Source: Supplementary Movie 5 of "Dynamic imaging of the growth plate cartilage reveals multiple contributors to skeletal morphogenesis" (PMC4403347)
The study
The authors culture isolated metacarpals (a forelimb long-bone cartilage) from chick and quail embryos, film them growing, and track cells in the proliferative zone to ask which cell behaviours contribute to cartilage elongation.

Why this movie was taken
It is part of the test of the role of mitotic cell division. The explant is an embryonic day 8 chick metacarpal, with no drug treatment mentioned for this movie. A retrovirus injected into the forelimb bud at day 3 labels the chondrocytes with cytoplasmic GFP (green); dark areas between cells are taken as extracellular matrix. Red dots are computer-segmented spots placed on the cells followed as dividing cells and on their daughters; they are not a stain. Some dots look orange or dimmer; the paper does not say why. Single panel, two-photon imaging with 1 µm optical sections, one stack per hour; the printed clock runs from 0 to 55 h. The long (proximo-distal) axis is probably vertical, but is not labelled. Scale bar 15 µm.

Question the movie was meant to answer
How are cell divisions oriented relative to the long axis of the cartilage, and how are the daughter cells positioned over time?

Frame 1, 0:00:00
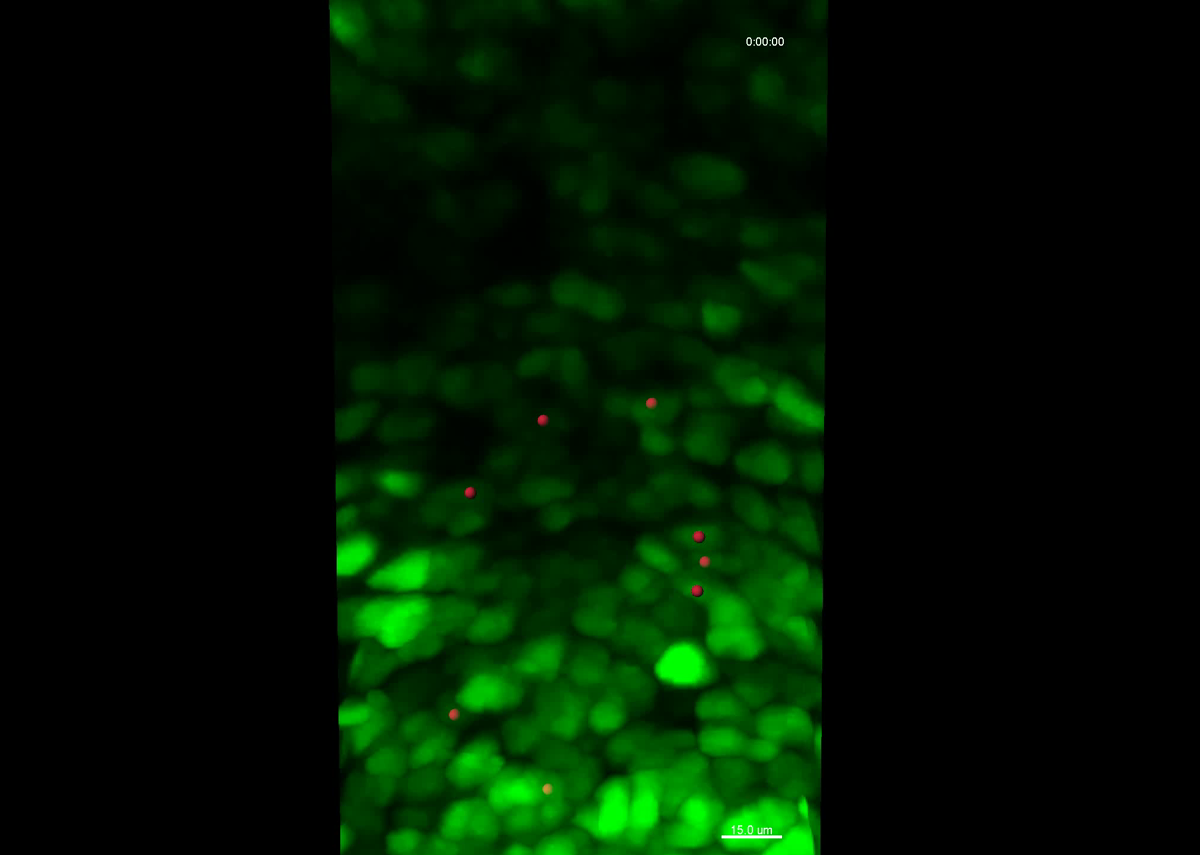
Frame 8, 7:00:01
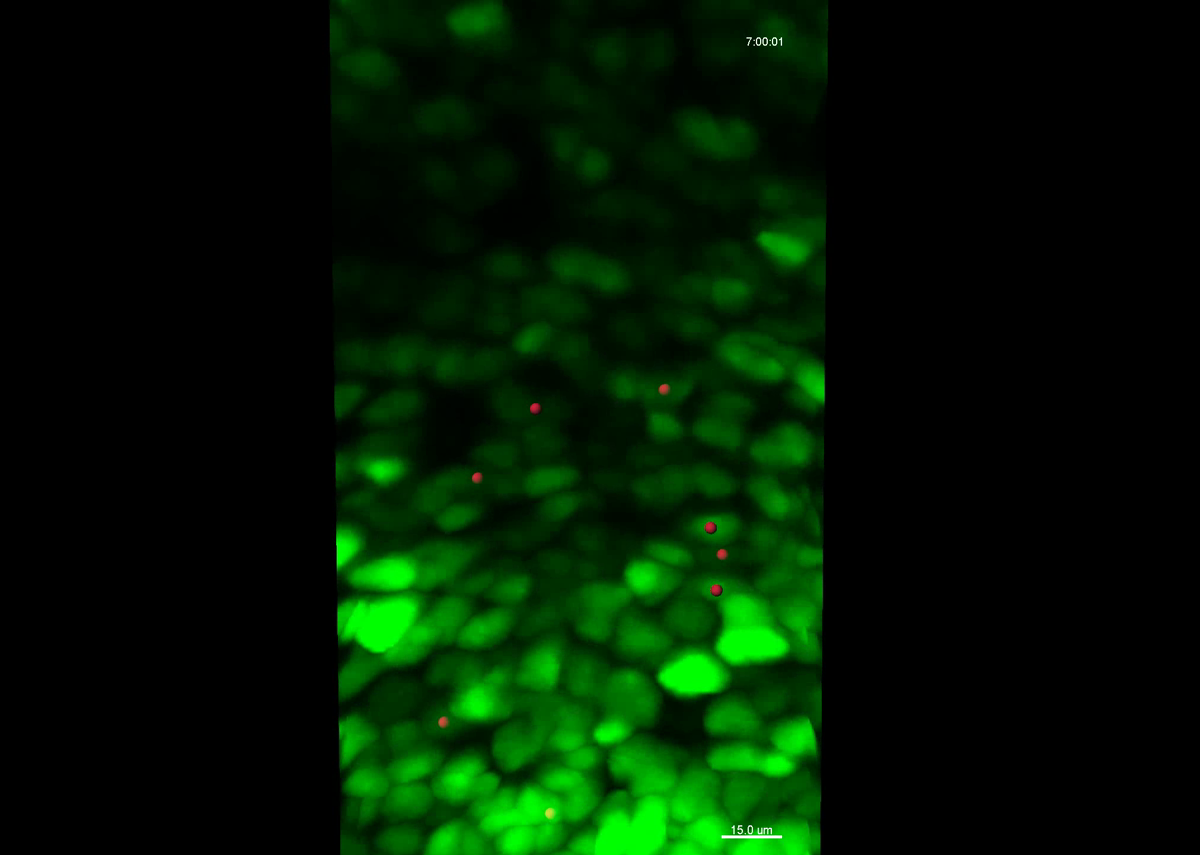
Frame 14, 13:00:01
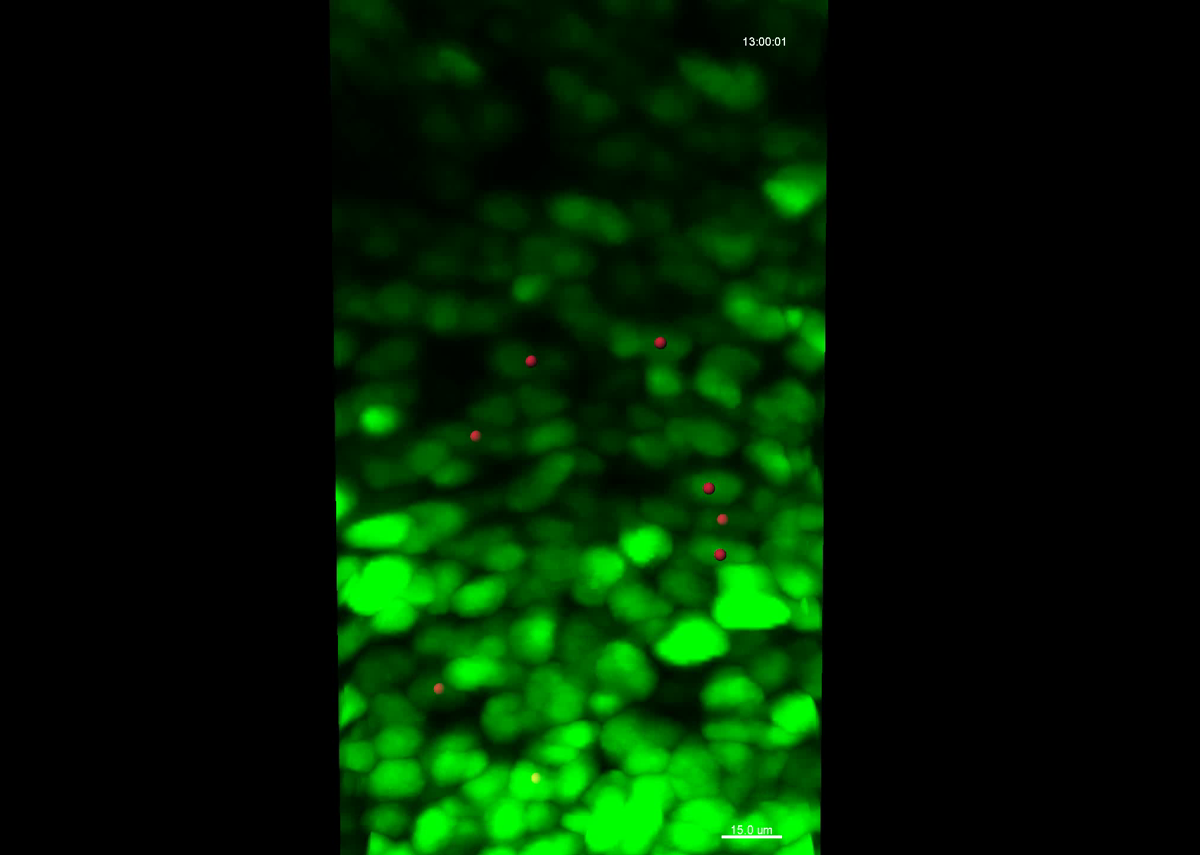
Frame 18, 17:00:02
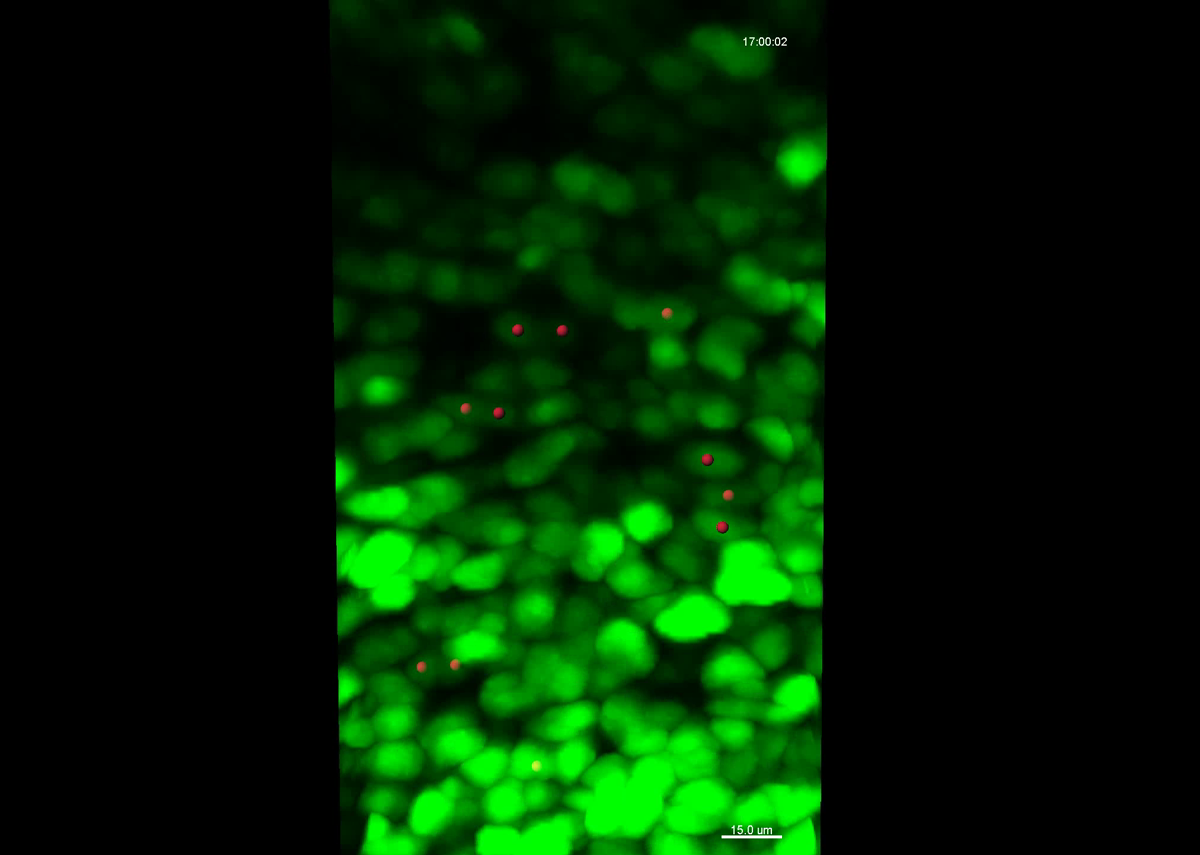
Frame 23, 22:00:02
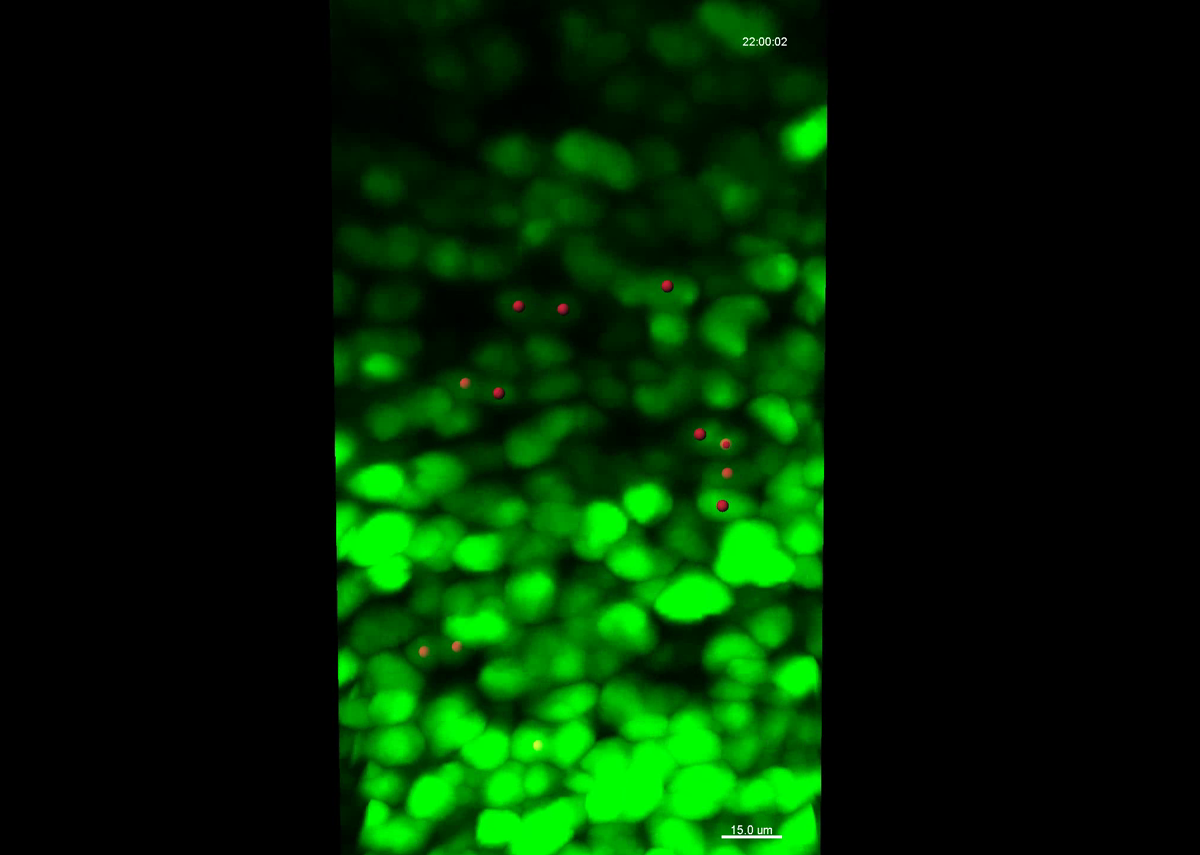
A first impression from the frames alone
Nearly all of the column's elongation is between its upper and middle cells; the middle-to-lower interval hardly lengthens. My notes treated the column as stretching in proportion to the tissue, but its two intervals behave very differently. Reading spot positions, with pairs averaged to a midpoint, the upper-to-middle gap along the probable long axis goes from about 6 µm at the start to about 8 µm by 17 h, 9-10 µm by 30-40 h and about 12 µm at the end. The middle-to-lower gap stays near 7-8 µm and ends at 6.5-7 µm, although the surrounding tissue lengthened by more than a third. Neighbouring chondrocytes may therefore sit in matrix that expands very unevenly at single-cell scale, with one interval opening and the next locked. Alternatively, the middle cell slips about 3 µm downward past its neighbours. Its dimmer, orange spots suggest a different depth, so a slow tilt of the explant could produce the same slip in projection. The interval pattern is seen; the matrix explanation is inferred.

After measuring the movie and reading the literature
Lopsided cell-column stretch is mostly a perspective artefact
In this movie three neighbouring cartilage cells seem to separate at only one of their two gaps, but the middle cell lies deeper and the movie is drawn with a perspective camera, and once that is allowed for both gaps lengthen by roughly 40% by the end, like the tissue around them.

First, what could not be done: the decisive test, 3D spot coordinates, is not available. One test came out against my reading: with time in the regression, the middle cell's slip follows time and not screen height, although the two are strongly collinear.

The case is one column of three founder chondrocytes with two intervals, in one explant. On the screen the reader measured correctly. From the first five to the last six frames the upper gap doubles (5.90 to 11.77 µm) and the lower does not change (7.34 to 7.47). Read literally, one strip of matrix opens and the next is locked.

The movie, however, is a volume drawn in perspective. The sides of the data block converge, identically at three times. In such a view a deeper cell is drawn nearer the frame centre. The middle cell is deeper: in Movie 6, with the same camera, its spots are 3-4.5% smaller than its neighbours' in 5 of 5 time windows, and their tracks are drawn over it. The column travels from 33 µm below the frame centre to 47 µm above it, so the deeper cell is shifted upward at first and downward later. Spot size predicts a 2.76 µm apparent slip; 3.19 is observed. After correction both intervals lengthen, x1.38 (95% 1.30-1.47) and x1.42 (1.35-1.49), near the paper's 39%.

Movie 3 shows the same cells from another camera. In 5 of 5 opening frames its upper gap is the larger, while in Movie 5 at the same hours the lower is larger in 5 of 5. A real arrangement cannot have both orders along one axis, so projection distorts at least one view. Uncorrected, Movie 3's lower gap grows x1.41 (1.19-1.71). The locked interval is absent in 1 of 1 other views.

The correction is imperfect. At 30-37 h corrected Movie 5 has the upper gap at x1.37 and the lower at x1.10, whereas corrected Movie 3 favours the lower gap (x1.66 by the end). The offset between cameras matches prediction in direction and at the last point, but is up to 0.65 µm off elsewhere. Tissue-wide, spot size correlates with departure from uniform stretch in 193 spots (rho -0.47), yet explains only a little of the scatter. Tracking noise, explant rotation or small real movements may supply the rest.

Seen: the on-screen pattern, the perspective view, the smaller middle spots, the reversed order. Inferred: that parallax is the main cause. Untested: true depth, rotation and any local matrix difference. I conclude that the locked-interval reading is not supported, and claim this only for this column.

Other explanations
1. Uneven matrix, lower interval locked (reader). For: Movie 5 raw gaps. Against: ML x1.42 corrected, and x1.41 uncorrected in Movie 3. About 3%.
2. Real 3 µm slip of the middle cell. Against: its fractional position is 0.522 at start and 0.515 at end in corrected Movie 5, and 0.590 to 0.542 in corrected Movie 3, i.e. no downward slip in either. About 3%. A smaller transient is not excluded.
3. Explant tilt or rotation during culture (reader's alternative). Shares the depth idea. Not needed for start-to-end change, but not measured; it could explain the poor mid-hour fit. About 9% as main cause.
4. Ordinary scatter plus tracking error. In 125 automatically tracked neighbour pairs of Movie 3, 23% gained 0.2 µm or less and 26% gained 4.4 µm or more, so one still interval is not unusual. These include parallax and uncurated tracks. Contributes in any case.
5. Jump in spot placement at division (18 h upper, 24-25 h lower, 39 h middle). Cannot explain the reversed gap order before any division.

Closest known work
PMC4403347 (source; opened) is nearest: same cells, 3D analysis, overall spreading 39% with local scatter in Fig. 3b. It does not treat this column or the rendering.
PMC6037772 (opened): mouse ulna explant by two-photon; y-axis distance change between chondrocyte pairs about 30 µm apart, compared by zone. Same kind of measurement, coarser scale, no adjacent-interval comparison in the passages read.
PMC10444880 and PMC11509684, both opened: daughter rotation and column formation; no interval stretch in the passages read.
PMC5499208 (abstract only): artefacts of maximum projection; related caution, different artefact.
What is left as new: nothing biological; only a caution about measuring distances on these rendered movies.

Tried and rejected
First crop missed the column. Middle and lower spots were mixed in frames 54-56, fixed by ordering. Movie 3 tracking failed after 45 h, redone with joint motion and checked by eye on 8 frames; only 4 of 6 late frames were fully tracked. Movie 6 proved to share the camera. Free two-view fit rejected as ill-conditioned. Automatic track of the upper cell in the 193-spot test looks wrong (-8 µm residual), so single-cell values there are not used. The suggestion in my first draft that the lower interval catches up late is withdrawn as a finding: Movie 3 contradicts it. Movie 3 correction uses a depth factor scaled from Movie 5, not measured independently.

